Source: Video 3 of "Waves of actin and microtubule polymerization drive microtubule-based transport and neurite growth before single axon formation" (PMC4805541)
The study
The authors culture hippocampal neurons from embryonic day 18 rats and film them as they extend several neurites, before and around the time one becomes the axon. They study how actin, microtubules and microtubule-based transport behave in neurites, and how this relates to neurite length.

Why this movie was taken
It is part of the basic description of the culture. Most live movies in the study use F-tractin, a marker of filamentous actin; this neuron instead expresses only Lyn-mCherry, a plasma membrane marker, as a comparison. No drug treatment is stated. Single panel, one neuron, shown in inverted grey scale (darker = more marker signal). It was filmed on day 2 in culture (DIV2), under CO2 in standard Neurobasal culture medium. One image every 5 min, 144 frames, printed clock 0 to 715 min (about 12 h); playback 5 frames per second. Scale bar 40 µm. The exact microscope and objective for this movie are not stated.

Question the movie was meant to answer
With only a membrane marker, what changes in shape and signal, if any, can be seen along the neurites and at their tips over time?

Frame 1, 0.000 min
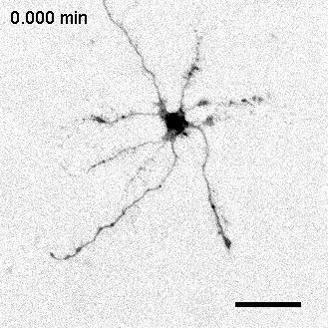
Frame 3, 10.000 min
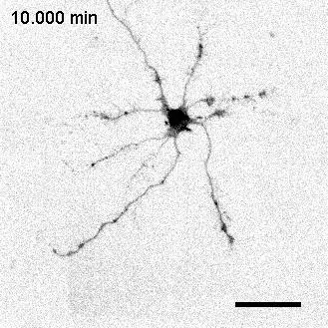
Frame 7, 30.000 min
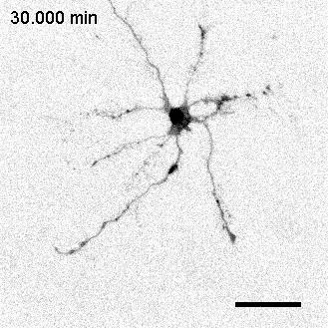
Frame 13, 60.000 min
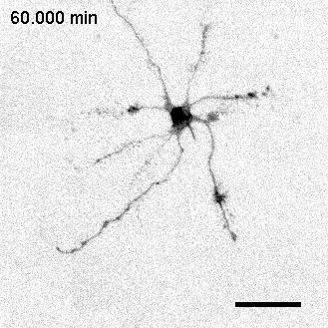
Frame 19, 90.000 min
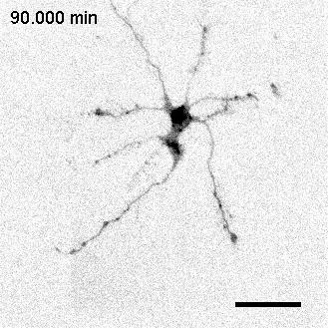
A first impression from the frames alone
A dense spur repeatedly forms at the same stretch of soma edge and is gone when the longest neurite carries a new wave. Seen: a short dense spur sits at this edge at 0-20 min and is gone at 30 min, when a compact swelling is on the longest neurite. A spike there at 60 min is followed by a frill (80 min), a sheet at the neurite base (90 min) and a released wave (100-105 min). A dense split spike is present at 490 min and gone at 510 min, when a wave is on the shaft. The notes add a spike at 460 min just before another launch. Inference: a fixed initiation site may build an actin-driven protrusion that slides along the soma edge into the neurite, so waves would start between neurites and not inside them. Waves are known; a recurrent, predictive soma site is not in the background.

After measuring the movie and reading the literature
Cell-body spur before some neurite waves
In one cultured neuron a small membrane spur kept re-forming on one stretch of cell-body edge and came just before 6 of 12 waves into the longest neurite, a weak link in a process (waves starting at the cell body) that is already known.

A young hippocampal neuron sends growth-cone-like waves from its cell body down its neurites. The first reader proposed that waves in the longest neurite begin as a spur on a fixed piece of cell-body edge between it and its right-hand neighbour.

The tests that would settle this cannot be run here: imaging every few seconds, an actin marker in this cell, and removal of the spur. Those I could run are mixed. Six of twelve waves in the longest neurite have a spur in the frame before, more than shifted times give (p=0.03); six do not. With automated wave detection, five of nine are preceded within two frames (p=0.07), and within the late active period four of six (p=0.055). There is no excess after waves. Several windows were tried.

The spur itself is real. It appears in 27 of 144 frames, in ten runs. Around the cell-body rim, this stretch is far more active than the other stretches without a neurite root, though roots are active too. No spur passes threshold from frame 25 to 92. Spur and wave sometimes coexist, so the title's 'gone when the longest neurite carries a new wave' is not a rule.

By run, six of ten contain or lead into a wave of the longest neurite, two lead into the right neurite, and two into neither. The right neurite's link is at chance (two of nine, p=0.55), so I do not claim a shared site.

Sliding is seen in two of the six linked runs: the signal steps along the edge from 49 to 105 degrees over frames 14-19 and from 50 to 93 over frames 118-120. In a third, a residual spur stays put while a separate patch appears at the root. In the other three no intermediate is resolved. Continuity, actin content and cause are untested.

The fixed rootless site was not found in the three other movies opened, which were partly sampled. One, Video 2 with an actin marker, does show an arc sweeping around the cell-body edge before actin enters neurites.

The source paper says waves leave the cell body stochastically. The text I read and Figs 1 and 7 show no mapping around the rim; its other figures were not opened. A 2026 Nature paper, PMC13538037, already reports repeated waves arising at the soma and entering one adjacent neurite. What is left as new is small: a recurring rootless rim site in one cell, before half the waves of one neurite, with two sideways displacements.

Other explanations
1. Shared bursts of activity without causation (about 33%): spurs cluster in f1-24 and f93-132, and within the late half the evidence is only p=0.04-0.13. Against it: the excess is before, not after, L waves (5/9 versus 2/9), and 2 angular sweeps.
2. Filopodia or an abortive neurite at a favoured site, unrelated to waves (about 10%): thin spikes at f13, 24, 93, 122; f122 is followed by no L or R wave within 2 frames. Against it: the 2 sweeps.
3. Artefact (about 2%): soma centre is saturated, but spurs lie outside it; frame-to-frame difference is steady at 13.5-15.4 with no repeated frame; drift registered.
Membrane accumulation versus actin cannot be separated with Lyn alone; Video 2 only makes actin plausible.

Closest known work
Nearest, opened: PMC13538037 (Nature 2026). Same: repeated perisomatic actin waves, somatic patches as origin, entry into one adjacent neurite, PA-RAC1 at the soma cortex evoking waves. Differs: cortical neurons, total patch intensity; in the passages read, no fixed rootless rim site or angular tracking. Left as new: a recurring rootless rim site in one cell, with 2 sideways displacements.
PMC5372798 (opened): waves usually emerge near the soma; material assembled in the soma to a threshold. Differs: one-dimensional stripes.
PMC5741660 (opened): waves emerge at the neurite base; Cdc42/Rac1 in inception. Differs: no rim precursor.
PMC4805541 (source, opened): waves from the cell body; no rim site in what I read.
PMC13400641 (abstract opening only): self-propelled actin assemblies making protrusions.
PMC6893363 (abstract opening only): radial somatic F-actin.

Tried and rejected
Spur as strict predictor: rejected, 6 of 12 L waves lack it. Spur gone on launch: rejected by coexistence. Spur shared by L and R: not supported by count (R 2/9 and 4/11, chance), although f24-25 and f113-115 look like exits to R. Sharp timing by cross-correlation: not found (r high from lag 2 to 6). First Video 2 rim kymograph discarded because registration followed bright actin; redone unregistered. Hand list possibly biased, so an automated list was added and was weaker.

